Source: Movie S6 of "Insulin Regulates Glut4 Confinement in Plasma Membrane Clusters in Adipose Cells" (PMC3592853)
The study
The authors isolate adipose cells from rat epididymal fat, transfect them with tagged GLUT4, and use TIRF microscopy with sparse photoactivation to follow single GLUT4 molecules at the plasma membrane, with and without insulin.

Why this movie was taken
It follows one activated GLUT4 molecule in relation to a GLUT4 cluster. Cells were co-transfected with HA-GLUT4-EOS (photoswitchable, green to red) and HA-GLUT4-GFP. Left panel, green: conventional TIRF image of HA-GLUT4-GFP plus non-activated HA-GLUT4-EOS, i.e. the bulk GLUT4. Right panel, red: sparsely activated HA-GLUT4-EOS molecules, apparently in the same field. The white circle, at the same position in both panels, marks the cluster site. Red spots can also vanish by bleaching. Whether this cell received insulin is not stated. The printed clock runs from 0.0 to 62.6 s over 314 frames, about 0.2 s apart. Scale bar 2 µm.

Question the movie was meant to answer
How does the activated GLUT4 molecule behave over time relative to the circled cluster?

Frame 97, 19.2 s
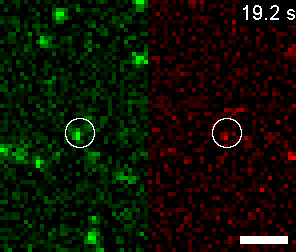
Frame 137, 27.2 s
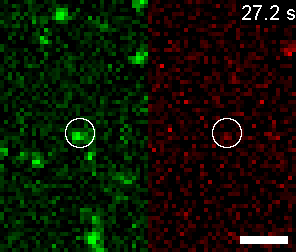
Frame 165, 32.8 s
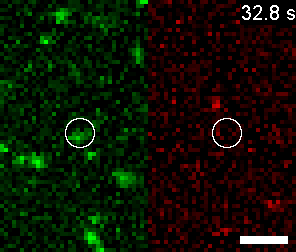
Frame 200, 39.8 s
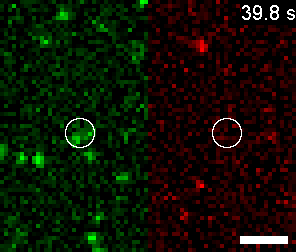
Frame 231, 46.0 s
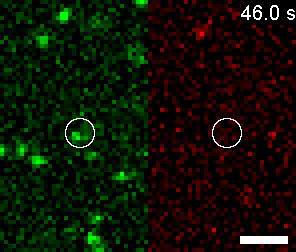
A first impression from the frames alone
Two activated GLUT4 signals leave the cluster within about 2 s after 30 s of quiet retention. Seen: a dim activated signal recurs in the core to 30.0 s. The core brightens two- to threefold at 30.2-31.0 s. A separate spot then sits on the rim from 31.2 s while the dim core signal continues to about 32.0 s. By 32.8 s one spot is outside and the core is at background, where it stays. Bulk GLUT4 remains throughout. Inference: if the core copy and the leaving copy are different molecules, their near-coincident loss after a long quiet hold is unexpected for independent events. Possible readings are an arriving copy displacing a held one, a GLUT4 oligomer splitting, or a brief loosening of the retaining scaffold. Chance bleaching of the held copy, or one copy with noise left in the core, remains possible.

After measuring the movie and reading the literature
Released GLUT4 may not be the long-held one
In the one event this movie was made to show, two lit GLUT4 glucose transporters are probably present: one that became visible in the cluster only a second earlier moves off, while the dim one held for 30 seconds goes dark in place a second later, with no evidence that the two losses are linked.

The claim that two losses are linked cannot be tested here: it rests on one event at one cluster, and the tests it needs, many two-copy events or colour-coded identities, are not in this file. What can be tested is whether two lit copies were present. In this one event they probably were.

GLUT4 gathers in small plasma-membrane clusters, and Movie S6 is offered as a single molecule escaping one. A dim red spot sits on the green cluster from the start, with one dark gap of a second. At 30.2 s it brightens two- to threefold for five frames. From 31.2 s a bright spot lies 0.65-0.8 µm away on the rim, while the core is still lit in five of five frames. I checked whether the rim spot merely leaks into the core. The same measure, at the same offset from the same spot in 26 later frames, averages -5, and no control direction exceeds a 5-frame mean of 10.7; the core averaged 72.5. Core plus rim add up to 238, against 235 for the bright phase. Noise is therefore a poor explanation.

One copy hopping rapidly between core and rim is harder to exclude. The two amplitudes correlate at -0.57 over five frames, the sign that hopping would give, though five points mean little. Against it, the rim does not brighten when the core ends, 166 before and 168 after.

Only one of the two signals is seen to leave. A path search finds the real departure easily but no second one after the core goes dark. The resident more likely bleached, entered a dark state or was internalised. From the paper's total loss rate, loss within one second of the exit has about a 2% chance and within two seconds either side about 8%, in a movie chosen for its release. The site was also bright at the start, and the resident survived. S1 and S5 offered one comparable site and no loss.

The origin of the bright copy is unseen: no arriving track or activation step stands out. The tag was amplified from tandem-dimer EOS, so brightness alone cannot count GLUT4.

Figure 4b,d presents hold and release as one history, and the text read mentions no second copy. What remains new is small: in this single example the departing copy was distinguishable for about one second, so it is weak evidence that a long-confined molecule was released. It still shows a lit GLUT4 leaving a cluster, and it does not bear on the paper's pooled rates.

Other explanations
(a) One copy plus noise or rim leak in the core: about 2%. Against: core 72.5 versus a largest control 5-frame mean of 10.7.
(b) One copy hopping between core and rim within each 0.2 s exposure: about 7%. For: core-rim correlation -0.57 (n = 5), summed amplitude conserved and close spacing. Against: it must straddle in 5 of 5 frames, the core keeps its old level, and the rim does not brighten when the core ends (166 before, 168 after).
(c) Coupled loss (displacement, oligomer splitting, scaffold loosening): about 5%. For: losses 1.0 s apart after 30 s. Against: the resident outlasts the exit, no second track is seen, and it survived earlier bright phases. An oligomer held for 30 s also needs its partner dark until 30.2 s.
(d) Tandem-dimer photophysics as the whole story: about 4%. The tag was amplified from tdEOS, so one GLUT4 may show one or two chromophores. That explains the brightness difference, not two lit positions.
(e) Drift, focus change or splicing: under 2%. Green core and a neighbouring red site persist.
Bleaching, a long dark state and endocytosis of the resident cannot be separated here; all fall within the main account.

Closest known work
Nearest opened paper: PMC3592853 (source). Same: this movie, single-molecule release from a cluster, and separate rates for bleaching, dissociation and endocytosis. Different: one molecule assumed, no two-copy event or correlated loss. What is left as new is only a rereading of 1 event: the copy that leaves is visible in the core for about 1 s, while the dim long-held one probably stays.
PMC10600063 (review, passages opened): GLUT4 dispersal, and whether clusters and oligomers are the same; no paired exit in the passages read.
PMC3912175 (passages opened): free RPA displaces RPA bound to DNA, the closest analogue of displacement; different system, shown by controlled titration.
PMC3520911 and PMC7536177 (search abstracts only): photoblinking makes fluorophores reappear.
Searches in checks gave no match by title or opening.

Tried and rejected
Rim leak as the source of the core signal: rejected by the offset control.
Activation pulse at 30.2 s: no step in field-mean red beyond scatter.
Arrival of the second copy: a possible path from the right (frames 144-151) is no better than control times.
Second outgoing track, or core copy joining the rim: no support.
Green cluster under the rim pause: rim green 19-31 against background 29.5. The 8-frame pause, D about 0.024 µm2/s from few steps, stays unexplained.
Brightening-then-loss statistics: S6 gave 3 detections (1 loss, the event itself), S5 none, S1 one site detected twice (no loss). Too few to test coupling, and the detector's criteria were coarse.

